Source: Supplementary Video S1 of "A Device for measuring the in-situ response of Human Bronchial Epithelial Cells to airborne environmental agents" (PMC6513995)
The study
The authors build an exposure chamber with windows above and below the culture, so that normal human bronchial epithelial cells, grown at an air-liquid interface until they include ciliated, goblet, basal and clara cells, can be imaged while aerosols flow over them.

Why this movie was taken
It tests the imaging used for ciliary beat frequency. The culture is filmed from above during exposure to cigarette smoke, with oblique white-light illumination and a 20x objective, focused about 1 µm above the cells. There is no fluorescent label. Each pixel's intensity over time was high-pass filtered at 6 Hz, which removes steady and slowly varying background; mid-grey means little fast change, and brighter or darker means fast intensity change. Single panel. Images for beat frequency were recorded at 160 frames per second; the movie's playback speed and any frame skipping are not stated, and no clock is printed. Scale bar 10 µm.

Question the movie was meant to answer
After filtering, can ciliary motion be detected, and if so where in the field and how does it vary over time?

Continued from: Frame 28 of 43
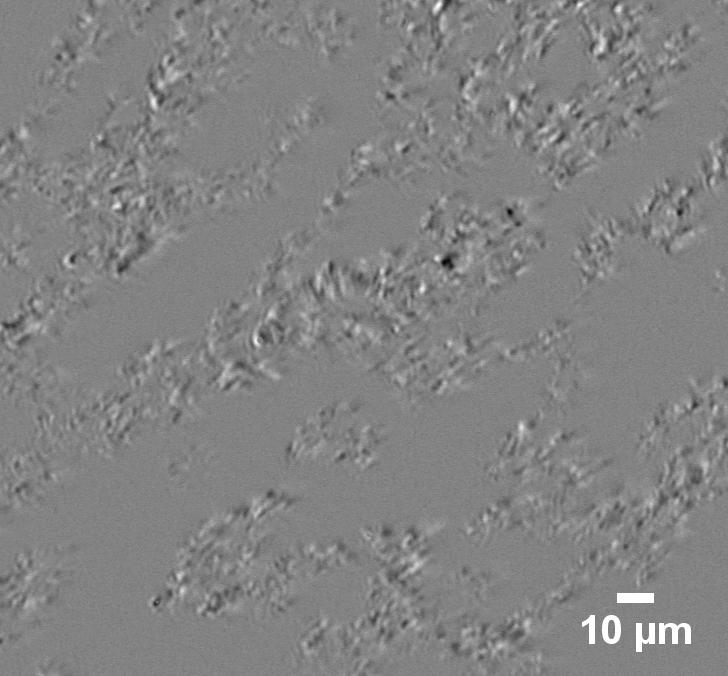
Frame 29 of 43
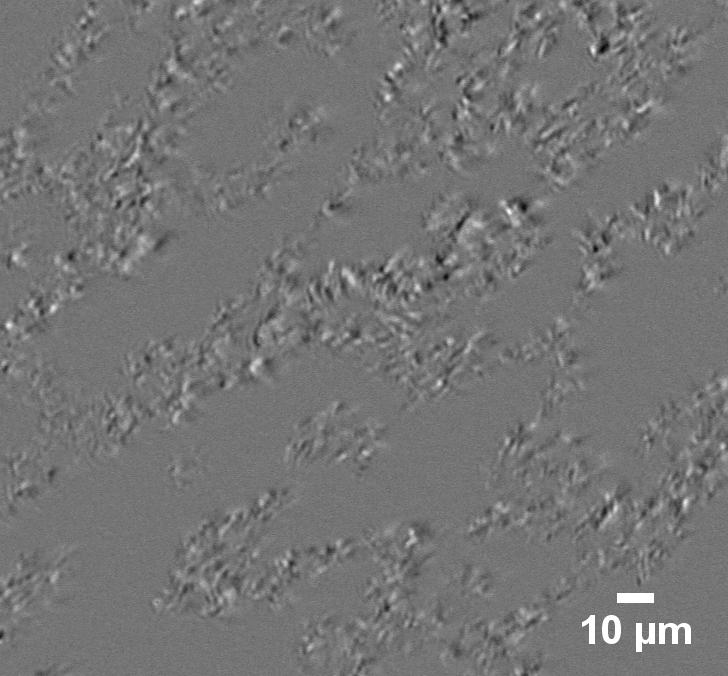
The ciliated cells have moved to a partly opposite point of the stroke: many streaks reverse contrast in place, with no patch lost or recruited and still no visible response to smoke. The evenly darker quiet areas are display scaling again.

In the central patch, the very dark spot and its bright flank swap contrast almost in place, and the second dark spot turns into a bright streak with a dark flank. Rooted tufts reaching another part of their stroke, or particles rocked on them, explain paired reversals better than passing debris. Between them, a dark streak about 6 µm long appears beside a broader bright area, near the earlier arc; several tufts heaving mucus there remains a guess.

The rounded feature at the junction with the neighbouring band reverses too: its bright crescent becomes a dark curved edge in the same place. This strengthens the case for one persistent body, such as a trapped globule, rocked with the beat.

A hooked dark-bright pair now marks the thread, whose stretch toward the central patch fades, so cilia and mucus both remain possible. The steep parallel streaks keep their orientation.

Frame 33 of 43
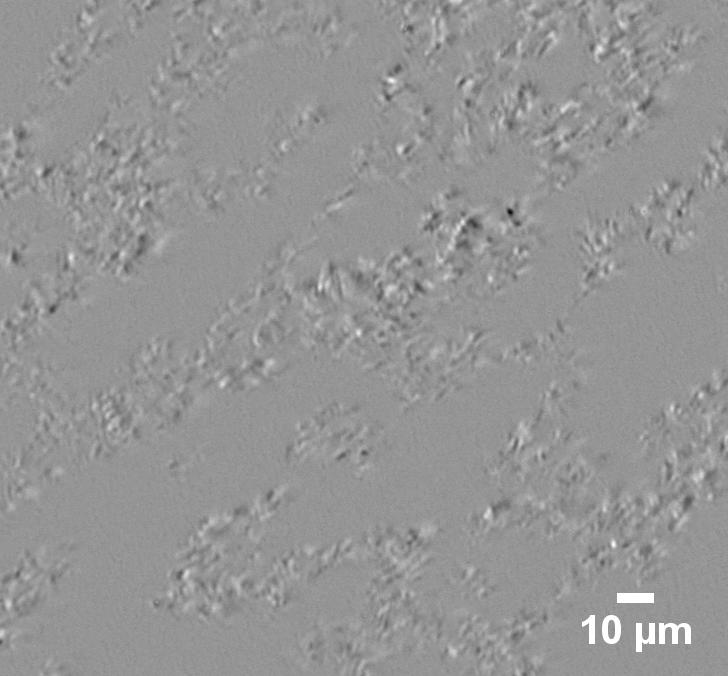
The ciliated cells move through roughly half a beat: their streaks hold through frame 31, then reverse contrast in place at frame 32, with no patch lost or recruited and still no visible response to smoke. The lower contrast throughout, on lighter quiet areas, is again display scaling rather than weaker strokes.

In the central patch's upper lobe, the dark streak holds and then fades; its broad bright flank darkens, and a narrow bright line about 10 µm long appears along nearly the same course. This longer line exceeds one cilium's length, so a row of tufts or the edge of mucus rocked by them is likelier than a single shaft. The nearby spot at the patch's edge, bright in frame 29, becomes compact and very dark in place, its usual return for a rooted tuft or held particle. The rounded feature at the junction with the neighbouring band also reverses, from a dark to a faint pale arc.

The thread passes from a dark beaded line to a fine pale one over 20 µm long, then to a short dash. That continuity leans slightly back toward a mucus strand, but aligned border cilia remain possible. The steep parallel streaks weaken, return and now splay slightly, still fitting a locally shared bending axis.

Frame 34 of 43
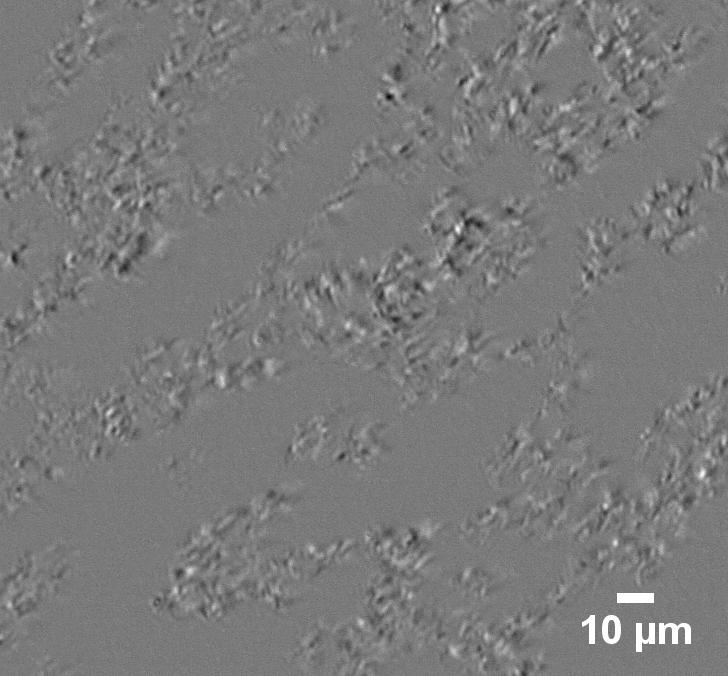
The ciliated cells are caught slightly later in the same stroke: most streaks keep their place and contrast, with no patch lost or recruited and still no visible response to smoke. The quiet areas darken evenly just as the very dark spot in the central patch fades, which supports my guess that single extreme spots set the display scale.

The long bright line in that patch's upper lobe breaks into a compact bright spot and shorter segments, edged by dark streaks along much the same course. Its pieces changing separately suits a row of tufts slightly better than one continuous mucus edge. A dark-bright pair at the upper patch's lower edge, some way along from the one that reversed earlier, keeps its polarity in place, as expected of a rooted tuft or held particle.

Lower in the central patch, a rounded group about 15 µm across, faint before, becomes clearly outlined. It could be one cell's tuft, but most of its streaks were already there and stand out partly because the display contrast rose. The thread's pale line stays put, so cilia and mucus both remain possible.

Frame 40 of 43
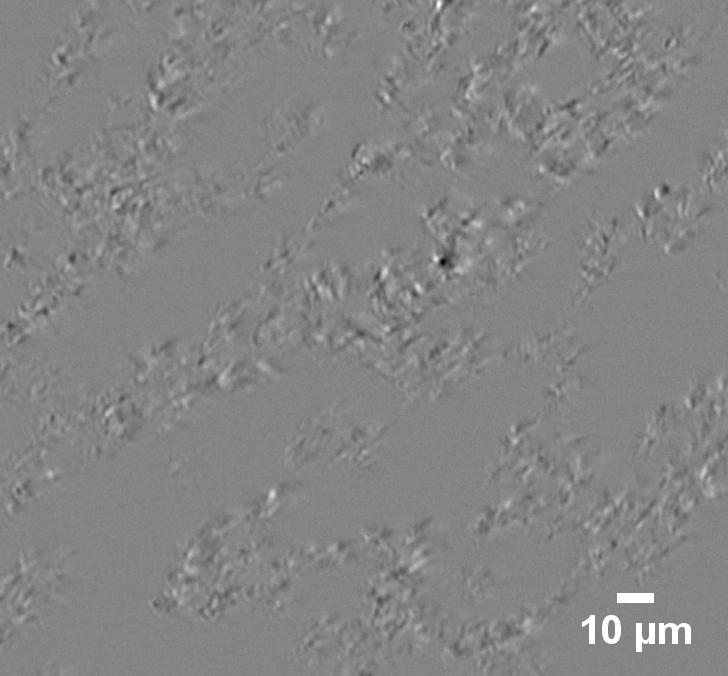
The ciliated cells keep beating from the same sites, with no patch lost or recruited and still no visible response to smoke. Across these six frames their streaks pass through a full reversal and back, a little over one beat. The lower overall contrast and lighter quiet areas coincide with one very dark spot in the central patch, which again supports display scaling.

That spot is an anchored reversal: its site is bright, then turns very dark within about a micrometre, where it has darkened about every six frames since frame 4. At the upper tip of the lower looped band, far from it, a compact site goes from bright to dark and back to bright without moving, taking four to five frames. Rooted tufts on repeating strokes, or particles held on them, explain this better than passing mucus, and the two sites seem to beat at different rates. The unknown frame interval still prevents an estimate in beats per second.

The rounded feature at the junction with the neighbouring band nearly disappears. The rounded group about 15 µm across reverses, then becomes recognisable again at the same place, though its outline does not show whether it is one cell. The steep parallel streaks keep their orientation, and the thread fades before returning as dark dashes, leaving cilia and mucus both possible.

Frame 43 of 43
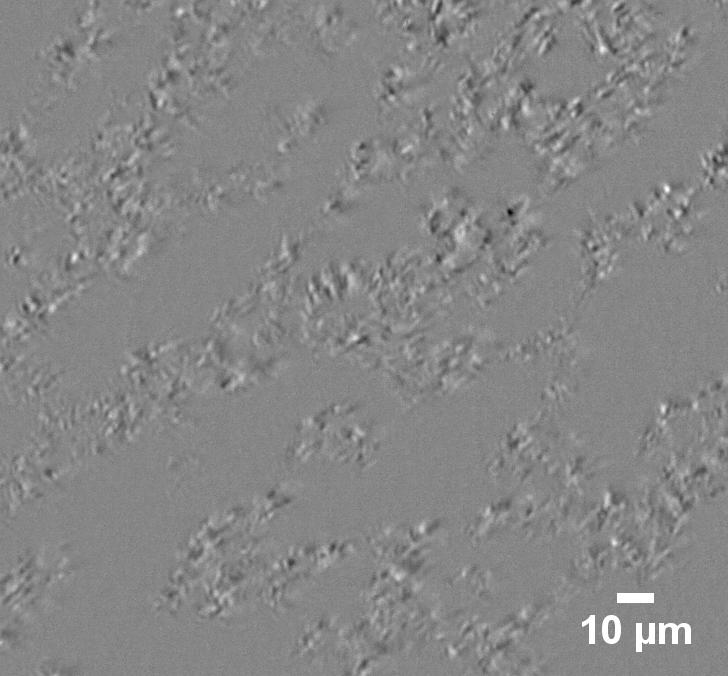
The ciliated cells are still beating at the sites where they began, with no patch lost or recruited. Many streaks reverse contrast in place between frames 40 and 43. Overall contrast rises and falls along with the grain of the quiet areas, which is display scaling.

In the central patch the very dark spot turns pale, leaving a small dark remnant about 2 µm away, while the spot at the patch's edge, about 22 µm off, darkens again. The two were dark together in frames 22 and 28 and are opposite now, so they are separate tufts, or particles held on them, drifting in phase because they beat at different rates. A bright area several micrometres across persists between them, perhaps heaved mucus. The steep parallel streaks return strongly. The rounded feature at the junction with the neighbouring band returns faintly. The thread forms a fine line, then breaks, so its identity stays unresolved. The rounded group about 15 µm across dissolves into diagonal streaks.

Overall, filtering detects fast rhythmic motion, most simply ciliary beating, in fixed patches whose fine pattern partly returns about every six frames. That spacing is the same early and late, so I see no slowing within the clip. Without a clock or a pre-smoke baseline, smoke's effect on beat frequency remains unknown.

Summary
Airway ciliated cells sweep mucus by beating many dynein-powered cilia, each rooted by a basal body in the cell's apical surface, and non-ciliated cells lie among them. From frame 1 to frame 43, fast motion stays in the same patches and narrow bands, none lost, recruited or spreading. Inside them the streaks reverse contrast in place and partly return about every six frames, as rooted cilia should. Single sites do the same: one spot in the central patch flashes dark at frames 4, 10, 16, 22, 28 and 40, within about half a micrometre. Field-wide changes in contrast and background are display scaling. I see no net transport.

Frames are unevenly spaced: some neighbours nearly match, others are largely reversed. The clip holds about seven beats. The 6 Hz filter implies beats shorter than about 0.17 s, so it probably lasts under about 1.2 s. Forty-three unskipped frames at 160 per second would need about 27 beats per second, far above the 12-15 of healthy human lung (PMC9435381), so frames were probably skipped.

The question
Largely answered. Where: the filter shows fast motion in multicellular patches, bands and small groups separated by quiet areas tens of micrometres wide; the layout is nearly identical early and late. Ciliary beating is the simplest source, though mucus or debris shaken by cilia contributes at some sites. Quiet areas could also hold still, slow or out-of-focus cilia.

How it varies: motion is rhythmic, mostly 6 to 8.5 beats per clip depending on place, without field-wide synchrony. The return near six frames is the same in both halves, so I see no slowing. Frequency in hertz, stroke direction and smoke's effect remain unanswered without timing and a pre-smoke baseline.

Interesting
Two sites about 22 µm apart in the central patch beat at different rates: one darkens about every six frames, the other every five, so they are opposite at frame 4, together at 22 and 28, and opposite at 40. I am confident of the difference, less sure that each is one cell. In zebrafish nose, patches of differing frequency limit synchrony to local domains (PMC9940908). Membrane labelling with timed high-speed imaging would test whether rate is set cell by cell.

Steep parallel streaks at one end of the central patch keep their orientation and, in almost every closely spaced frame pair, slide sideways toward the body of the patch; like contrast repeats about every 6 µm. This could be a short travelling wave, or one half of each stroke showing more strongly. Other groups differ, which may limit transport. I am moderately sure. Stroke tracking, basal-foot labelling and tracer beads would test it.

A rounded feature 7-8 µm across, where the central patch meets the neighbouring band, swaps between dark and bright arcs with the beat from about frame 16 to 33, then nearly vanishes. A trapped globule is my guess; mucin labelling would test it. The narrow thread between the upper and central patches has a similar rhythm and stretches a few micrometres apart vary separately, which leans toward border cilia over a taut mucus strand. Acetylated-tubulin labelling or a gentle wash would decide.

